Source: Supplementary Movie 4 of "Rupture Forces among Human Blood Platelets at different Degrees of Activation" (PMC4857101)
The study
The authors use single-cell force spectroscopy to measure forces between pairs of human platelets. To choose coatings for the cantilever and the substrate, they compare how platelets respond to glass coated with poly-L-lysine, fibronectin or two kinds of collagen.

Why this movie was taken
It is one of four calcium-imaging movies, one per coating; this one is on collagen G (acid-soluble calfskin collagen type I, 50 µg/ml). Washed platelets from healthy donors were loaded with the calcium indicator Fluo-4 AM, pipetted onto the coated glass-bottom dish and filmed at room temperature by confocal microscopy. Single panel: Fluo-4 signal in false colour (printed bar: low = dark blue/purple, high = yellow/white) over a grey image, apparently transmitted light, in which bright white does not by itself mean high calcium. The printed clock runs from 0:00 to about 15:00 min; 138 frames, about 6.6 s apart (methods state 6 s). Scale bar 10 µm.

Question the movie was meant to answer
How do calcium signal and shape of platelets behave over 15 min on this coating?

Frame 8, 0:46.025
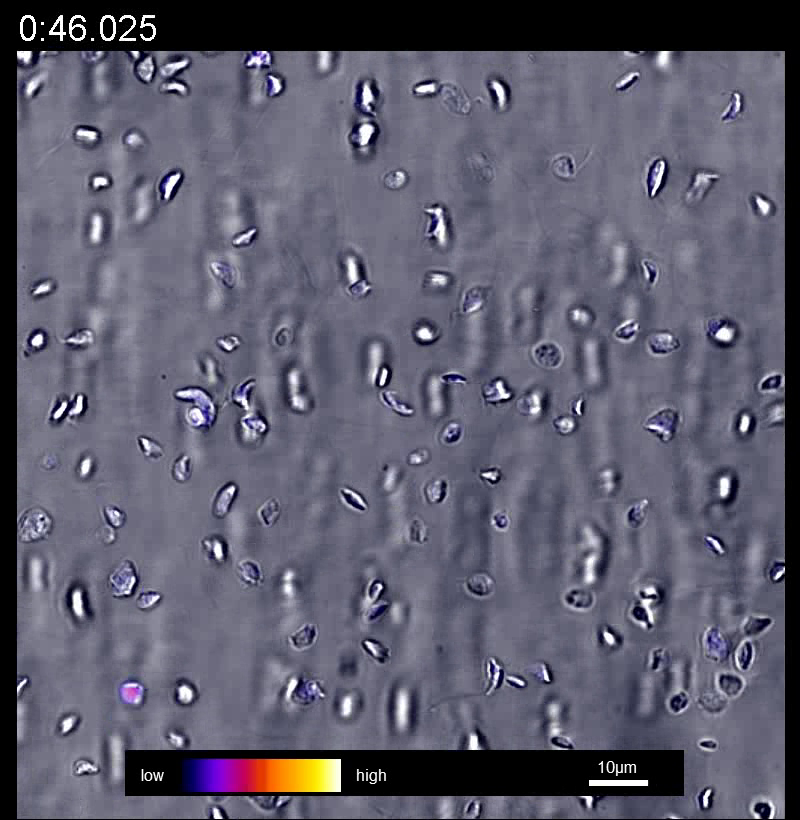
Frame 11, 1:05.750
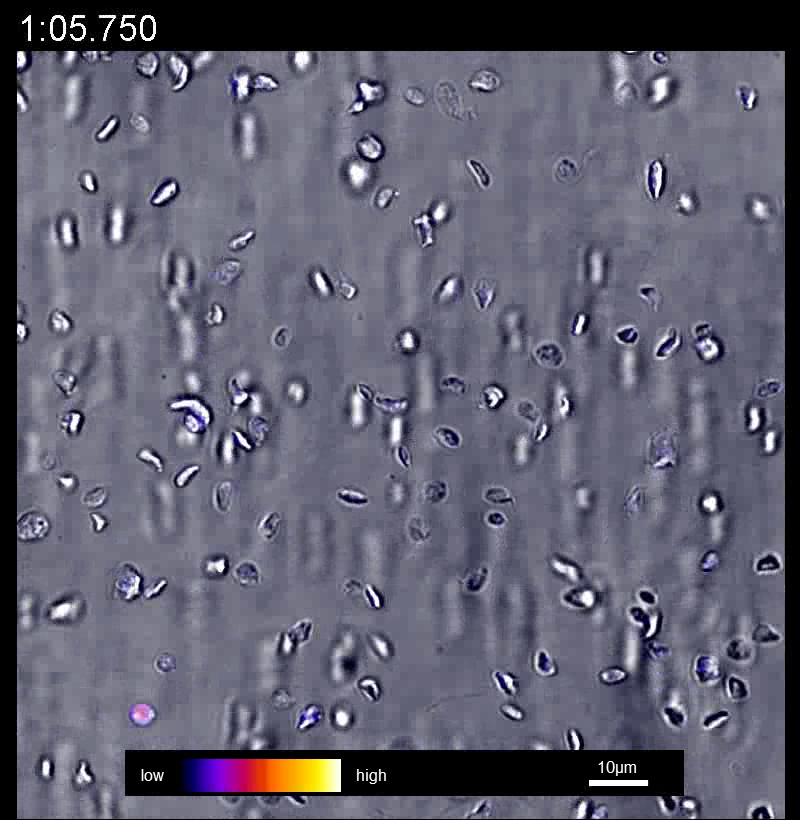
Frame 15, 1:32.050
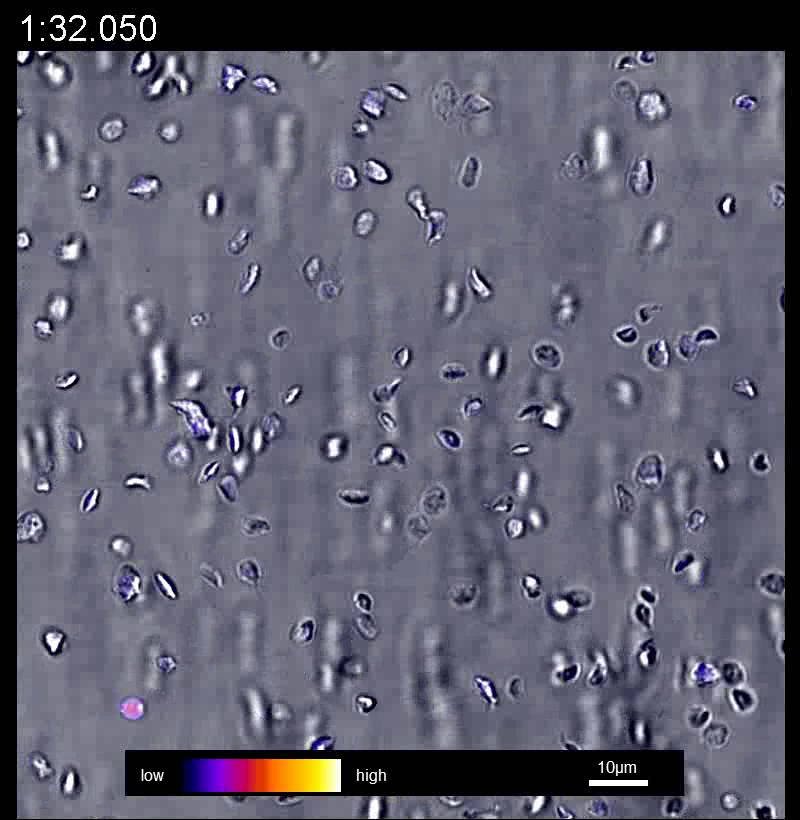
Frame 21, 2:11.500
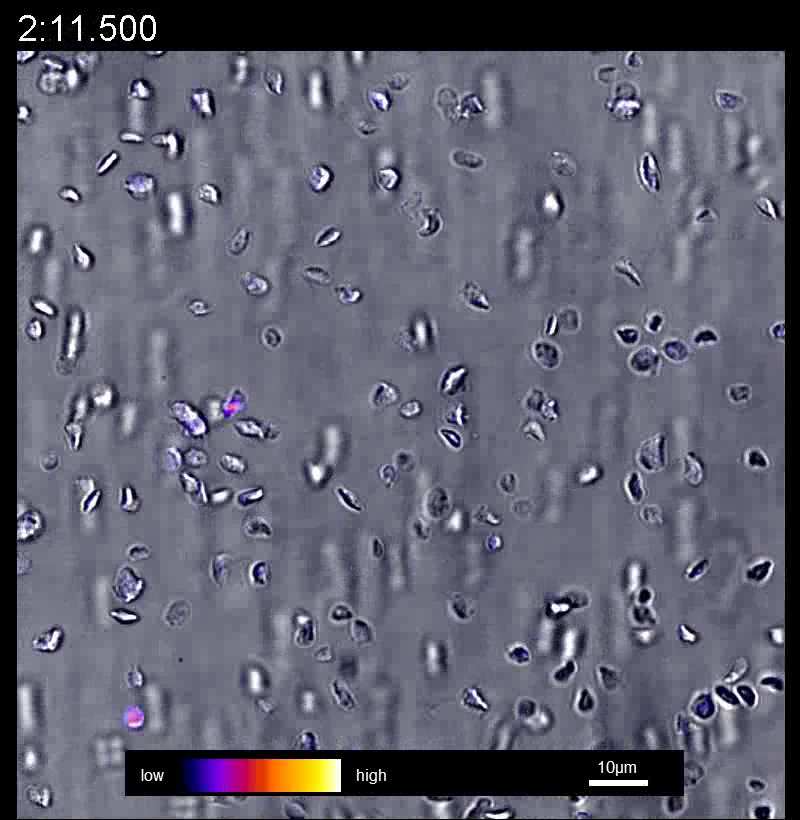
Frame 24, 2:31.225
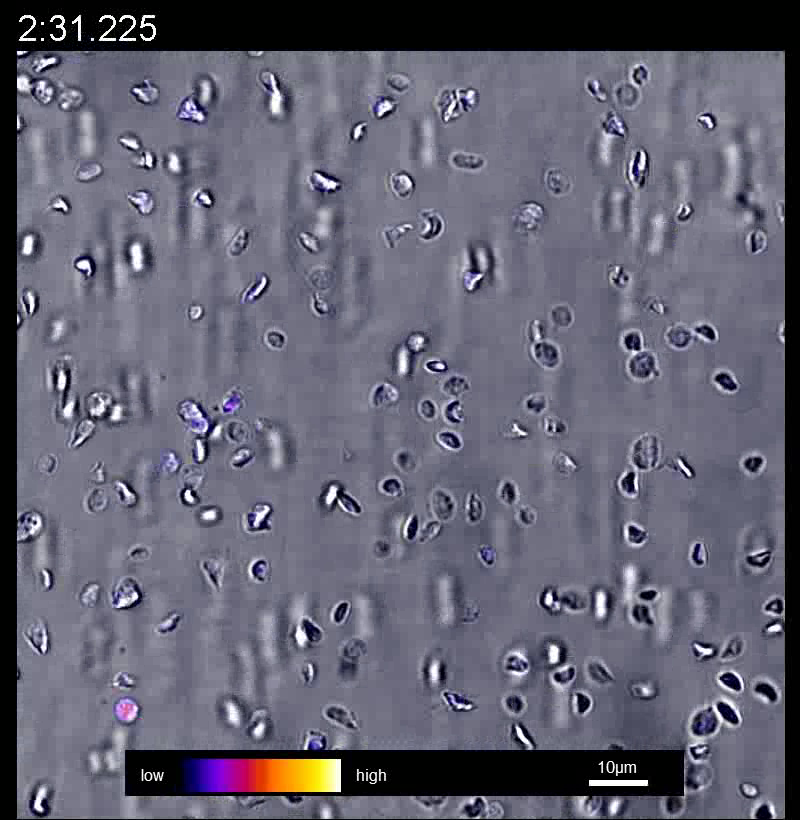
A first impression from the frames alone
One platelet stays pinned for over 14 minutes without a visible calcium rise or filopodia. A small smooth platelet, about 3 µm wide by eye, can be found at the same spot in nearly every displayed frame from 0:46 to 15:00. A fixed speck nearby moves no more than it does, so the stage is steady. Neighbours rock, slide, turn spiky or light up, but this cell keeps a round, low-Fluo-4 outline. The notes mention it only briefly, yet it is among the earliest and firmest adhesions in the movie. It suggests a stable, non-signalling adhesion state, perhaps α2β1 or nonspecific binding without enough GPVI clustering. A dead or dye-poor cell would look the same.

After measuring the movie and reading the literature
A quiet platelet stays put on weak collagen
One human platelet on a weakly activating collagen coating stays at the same spot for about 14.5 minutes with no visible calcium rise or spikes, but it rocks and turns rather than being firmly pinned, and the movie cannot tell a living quiet cell from a dead or dye-free one.

A platelet that touches collagen may signal, grow spikes and spread, or may simply sit there. The first reader picked one that sits and proposed a stable, non-signalling adhesion. The decisive tests, whether the cell is alive, loaded with dye and held by a given receptor, cannot be made from this movie.

What is seen concerns one cell. It arrives at about frame 5 and a matching body is there until frame 138, roughly 14.5 minutes, with brief overlaps by passing cells. It never brightens: its highest red-minus-green value is 9, while responders exceed 40. The same measure finds 5% of sharp objects responding here and 97% on poly-lysine at 15 minutes. No spikes are resolved, though thin ones could be missed.

'Pinned' came out wrong. A nearby speck moves 0.30 µm rms, the cell 0.57-0.72 µm. It begins tilted, lies down, and its inner pattern turns. In frames 84-111 the three-frame correlation is 0.54, against 0.98 for one silent platelet on poly-lysine. It looks tethered, not fixed. Its abrupt contrast flip at frames 53-54 is a refocus.

Is it special? Being unlit is not. Staying put is less common than I first assumed: of 32 other objects sharp at frame 20, only one smooth rod-shaped cell, and possibly a second, stayed to the end quiet and unspiked; another stayed but became spiky. Of 32 others sampled at frame 70, about four stayed unlit to the end. These counts are by eye. Long quiet residence is thus a minority behaviour, and not unique.

That rarity cuts both ways. About 3% of sharp objects on poly-lysine stay unlit, so a few inert or unloaded cells could explain it. The cell's faint blue is usually within the range of the others but sometimes near zero. I favour a live, weakly held cell at about 65% over an inert one at about 28%. α2β1 is untested; bulk work on monomeric collagen I makes it plausible, nothing more. Early oscillating attachment is known on collagen IV, but those platelets go on to spread.

The source paper already states the population version: platelets stay round on collagen G at 15 minutes, keep a non- or weakly activated form for up to about 30 minutes and can be loosely bound, with the lowest calcium. What remains is one followed cell and its rocking: a small addition of low interest.

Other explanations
1. Dead, unloaded or dye-poor platelet (about 28%). For: no calcium change; blue near zero in some frames; staying quiet is rare (1-2 of 32 others), which is close to the about 3% unlit on PLL, so a small inert fraction could account for it; one such rigid cell was seen on PLL. Against: blue usually within the range of the other cells. Rocking does not argue for life, since an inert cell can rock in fluid.
2. Distinct stable non-signalling α2β1 adhesion state (about 5%). For: bulk static adhesion to monomeric collagen I needs α2β1. Against: no receptor test; turning argues against firm multi-point adhesion. Untested.
3. One cell replaced by another during an overlap (about 2%). Against: similar body before and after, but overlaps leave a gap.
4. Stage drift or repeated frames: excluded; specks are steady and successive frames all differ.
5. Thin broad look in frames 84-112 as spreading: cannot be separated from focus.

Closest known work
PMC4857101 (source, opened): nearest. Same state, round and low-calcium platelets on collagen G at 15 min and beyond, as a population statement. Left as new: only the residence and rocking of one followed cell. 
PMC4855633 (opened): static adhesion to monomeric collagen I is α2β1-dependent with modest GPVI part; bulk 1 h assay, no calcium or shape. 
PMC7281675 (opened): platelets on collagen IV attach and detach in oscillations early on; differs because they then extend filopodia and spread. 
PMC5347898 (opened): about GPVI-dimer clustering on collagen; no quiet adherent cell in the passages read.

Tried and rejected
My first draft called this cell ordinary and typical; the residence count contradicts that for staying put, so the claim is narrowed to being unlit. Free-running tracker slid onto neighbours after frame 92; discarded. Ring fit locked on texture after frame 70. First population tracker missed the focal cell, its positive control; discarded. Linked tracker breaks at the refocus and finds only 2 long tracks here, an undercount. Median-image peak counts are inflated by image borders and not used as a count; a sharp median at one place may also come from different cells. Blue excess is a weak dye proxy. Checks failed on a missing library.

